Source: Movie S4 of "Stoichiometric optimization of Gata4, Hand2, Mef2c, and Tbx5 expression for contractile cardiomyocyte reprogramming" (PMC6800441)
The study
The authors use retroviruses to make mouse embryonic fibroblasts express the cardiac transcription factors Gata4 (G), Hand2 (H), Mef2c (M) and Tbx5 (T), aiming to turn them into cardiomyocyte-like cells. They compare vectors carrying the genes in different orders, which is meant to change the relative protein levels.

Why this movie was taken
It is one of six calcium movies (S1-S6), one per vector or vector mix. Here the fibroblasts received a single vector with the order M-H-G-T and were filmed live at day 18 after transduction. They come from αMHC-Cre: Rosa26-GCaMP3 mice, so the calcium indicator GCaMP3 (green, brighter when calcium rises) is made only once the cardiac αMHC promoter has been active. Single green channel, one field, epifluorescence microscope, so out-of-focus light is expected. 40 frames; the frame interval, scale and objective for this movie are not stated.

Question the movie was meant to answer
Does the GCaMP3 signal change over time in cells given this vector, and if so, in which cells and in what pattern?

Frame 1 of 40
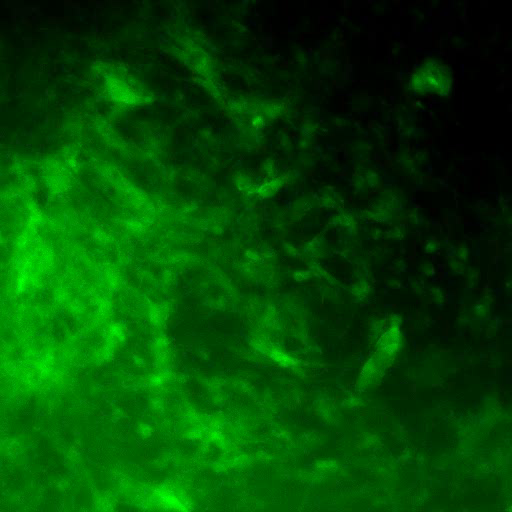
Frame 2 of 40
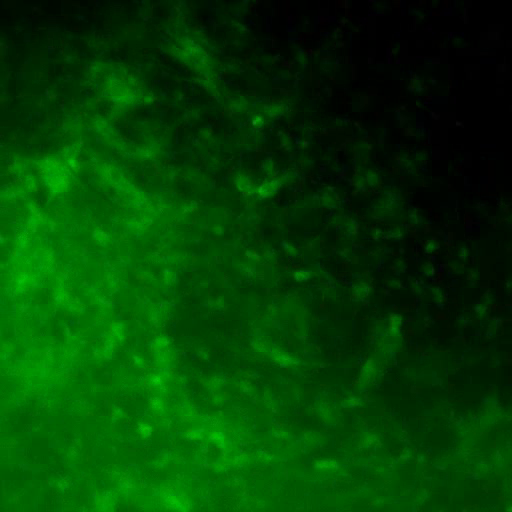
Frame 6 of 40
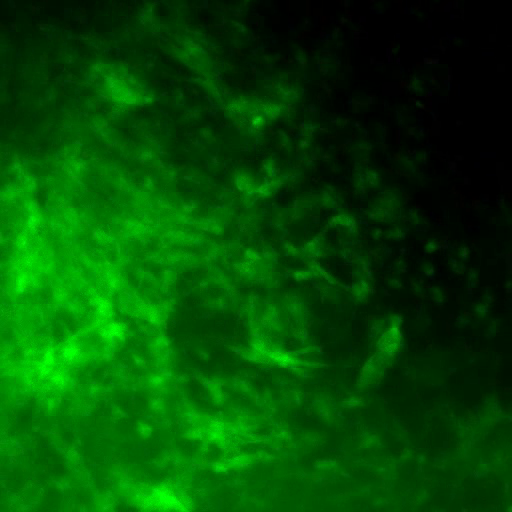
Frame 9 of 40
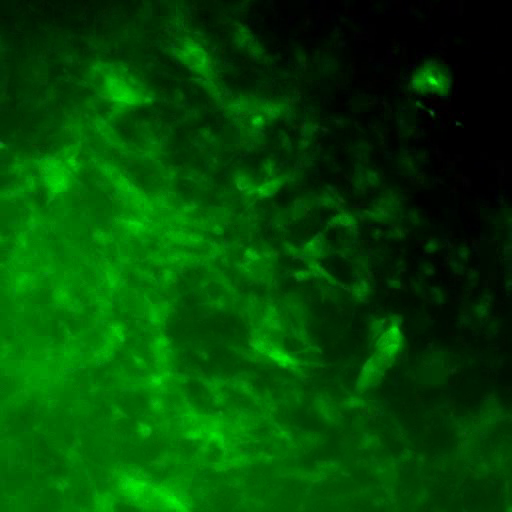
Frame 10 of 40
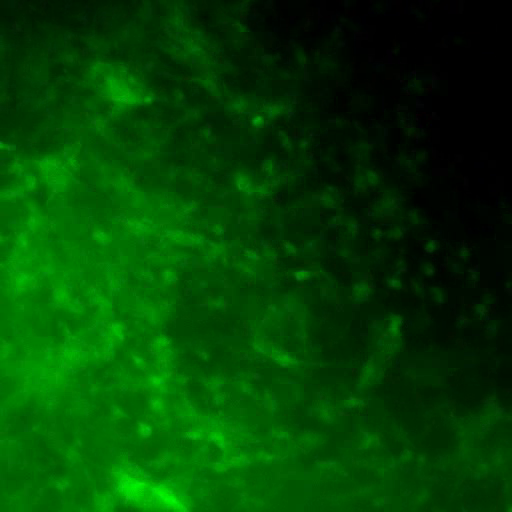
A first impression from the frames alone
Plateau, pause and every-other-frame alternation could be one drifting beat seen through slow sampling. In the frames the shared group shows three regimes: held high at 6-9, mostly low at 15-22, and high-low alternation (23, 25, 27-28 in parts of the outer mat, then 34, 36, 38, 40 with troughs at 35, 37, 39; 39 is from the notes). The notes treat these as different physiological phases. A regular beat sampled too slowly gives the same three patterns: near a whole number of beats per frame it looks frozen high or low, and near a half-integer number it alternates. A small common drift in rate could then explain the plateau, the pause and the alternation without cells losing or regaining coupling. That this drift would appear in separated cells together would itself imply a common drive. This is inference; the frame interval is unknown.

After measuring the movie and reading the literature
Flash pattern does not fit one drifting beat
The movie samples the flashing too coarsely to show its true rhythm, and its bright runs, dim runs and every-other-frame flashes are mostly no more than chance frame order would give, with no good sign of one regular, slowly drifting beat shared by the cells.

Fibroblasts given the M-H-G-T vector flash in this movie, and several separated areas flash together. The question was whether their plateau, pause and alternation are one regular beat, slowly drifting, seen through slow sampling.

The decisive test cannot be run: no frame interval or fast recording is available. What follows is limited to one field and four named members.

The shared flashing is real. Mat, basket, branching cells and broad cell correlate at 0.54-0.89, while an isolated star cell does not. But all four are up together in only 8 of 22 active frames. The plateau at 6-9 lasts three frames in the mat and four in the others. During the pause the broad cell is still 26% up at 15 and branching cells 20% at 19. Clear alternation at 34-40 is in the mat only, 1 of 4 members. Against shuffled frames, alternation (p=0.46) and plateau (p=0.11-0.27) are ordinary; only low runs in mat (p=0.03) and broad cell (p=0.015) stand out, uncorrected. None of 5 other movies shows the regimes beyond shuffles.

The first reader is right that sampling is coarse: lag-1 autocorrelation is 0.06, and flashes can end within one frame. Physiological labels such as coupling loss are not justified.

A small common drift is not supported. A single smoothly drifting clock fits the joint traces no better than shuffles (p=0.32-0.95), while clean simulated drifting beats were always detected, as were 3 of 4 rhythmic real cells from S3 and S6. Measurements against this reading: the mat alone reaches p=0.049 in two drift classes, and 4 of 28 uncorrected S4 tests fall below 0.05; a large-drift fit is borderline (p=0.066); and timing jitter of 0.2 cycle abolishes the test's power. A jittery beat is therefore not excluded.

One cell shows slow calcium. The knob of the broad cell falls steadily over frames 13-21, decay constant 2.7 frames. This is one cell, and it does not explain the 6-9 plateau. A movie-wide search gave 35 slow falls against 8-20 in shuffles, so no wider claim is made.

Best explanation, about 60%: irregular, partly shared flashes, coarsely sampled. Why participation varies is untested.

The paper counts flashing cells and plots no traces. The nearest opened paper demonstrates aliasing in beating-heart microscopy; irregular beating in cultured heart cells is also known. Only a negative result on this movie is left as new.

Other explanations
A. One regular beat with small smooth drift, aliased (first reader's idea), about 10%. For: sampling is coarse; mat-before-broad order at 6-9, 12-15 and 31-32 could be one waveform at successive phases; the mat alone reaches p=0.049. Against: joint fit at chance; basket p=0.63 or more and broad p=0.22 or more alone, and six-ROI fit p=0.098 or more; alternation clear in 1 of 4 members. Jitter of 0.1 cycle still leaves 73% power, 0.2 leaves none.

B. One clock with large rate swings, about 15%. For: R2 0.549, p=0.066. Against: the fitted rate spans about 0.85 cycle per frame (inferred from coefficients), large unless there are many beats per frame, and hard to tell from irregular beating.

C. Truly slow calcium in part of frames 11-21, an addition to the other explanations, about 75% that it occurs in the one cell counted. For: the knob of the broad cell (1 of 1 examined, 1 of 4 members) falls 163, 140, 129, 105, 91, 88, 84, 79, 73 over 13-21, decay constant 2.7 frames; a bottom patch rises 186 to 228 over 10-13. Against: a movie-wide detector found 35 slow-fall regions but also 8-20 in shuffled movies, so small ones mean little; region sizes were not compared with shuffles. It does not explain the 6-9 plateau, which ends in one frame.

D. Flicker, focus or motion, under 3%. Against: dark corner steady at 0-0.3, star cell independent, zero measured shift.

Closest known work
Nearest opened paper: PMC7720908 (opened at passages) shows by simulated chirp and by imaging the beating zebrafish heart that stroboscopic sampling of a beat is strongly subject to aliasing and its apparent motion cannot be trusted. Same: the principle behind this finding. Differs: a correction method in a regular heart, not irregular flashing in reprogrammed cells. What is left as new here is only a negative test on one movie.
PMC8178324 (opened at passages): single mouse primary cardiomyocytes have mean interbeat intervals from 0.12 to 5.3 s, and clusters can fluctuate as much as single cells. Same: irregular spontaneous beating. Differs: cell source, motion readout.
PMC4579788 (opened at passages): iCMs show variable firing rates and spontaneous calcium transients. Differs: individual-cell recordings, no shared regimes.
PMC6800441 (source, opened): same movie, no rhythm analysis.
PMC4710702 (abstract only): calcium synchronisation in iPS-cardiomyocyte clusters.

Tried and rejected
A first phase-fit script crashed and was rewritten. Lag asymmetry (mat leads broad, 0.40 vs -0.14, p=0.005) was not used: it comes only from frames 5-16 and vanishes outside them (-0.00 vs -0.09). Absolute beat rate from GCaMP3 kinetics was dropped: passages returned from a check gave no usable GCaMP3 decay and the interval is unknown. PMC8021717 was opened for sampling arguments, no match. S6 cells with resolved 3-frame pulses were not used to set the S4 clock, since intervals may differ. Steady beat without drift gave R2 0.21, p=0.87. The slow-fall detector was rejected as movie-wide evidence because shuffles also give 8-20 hits.

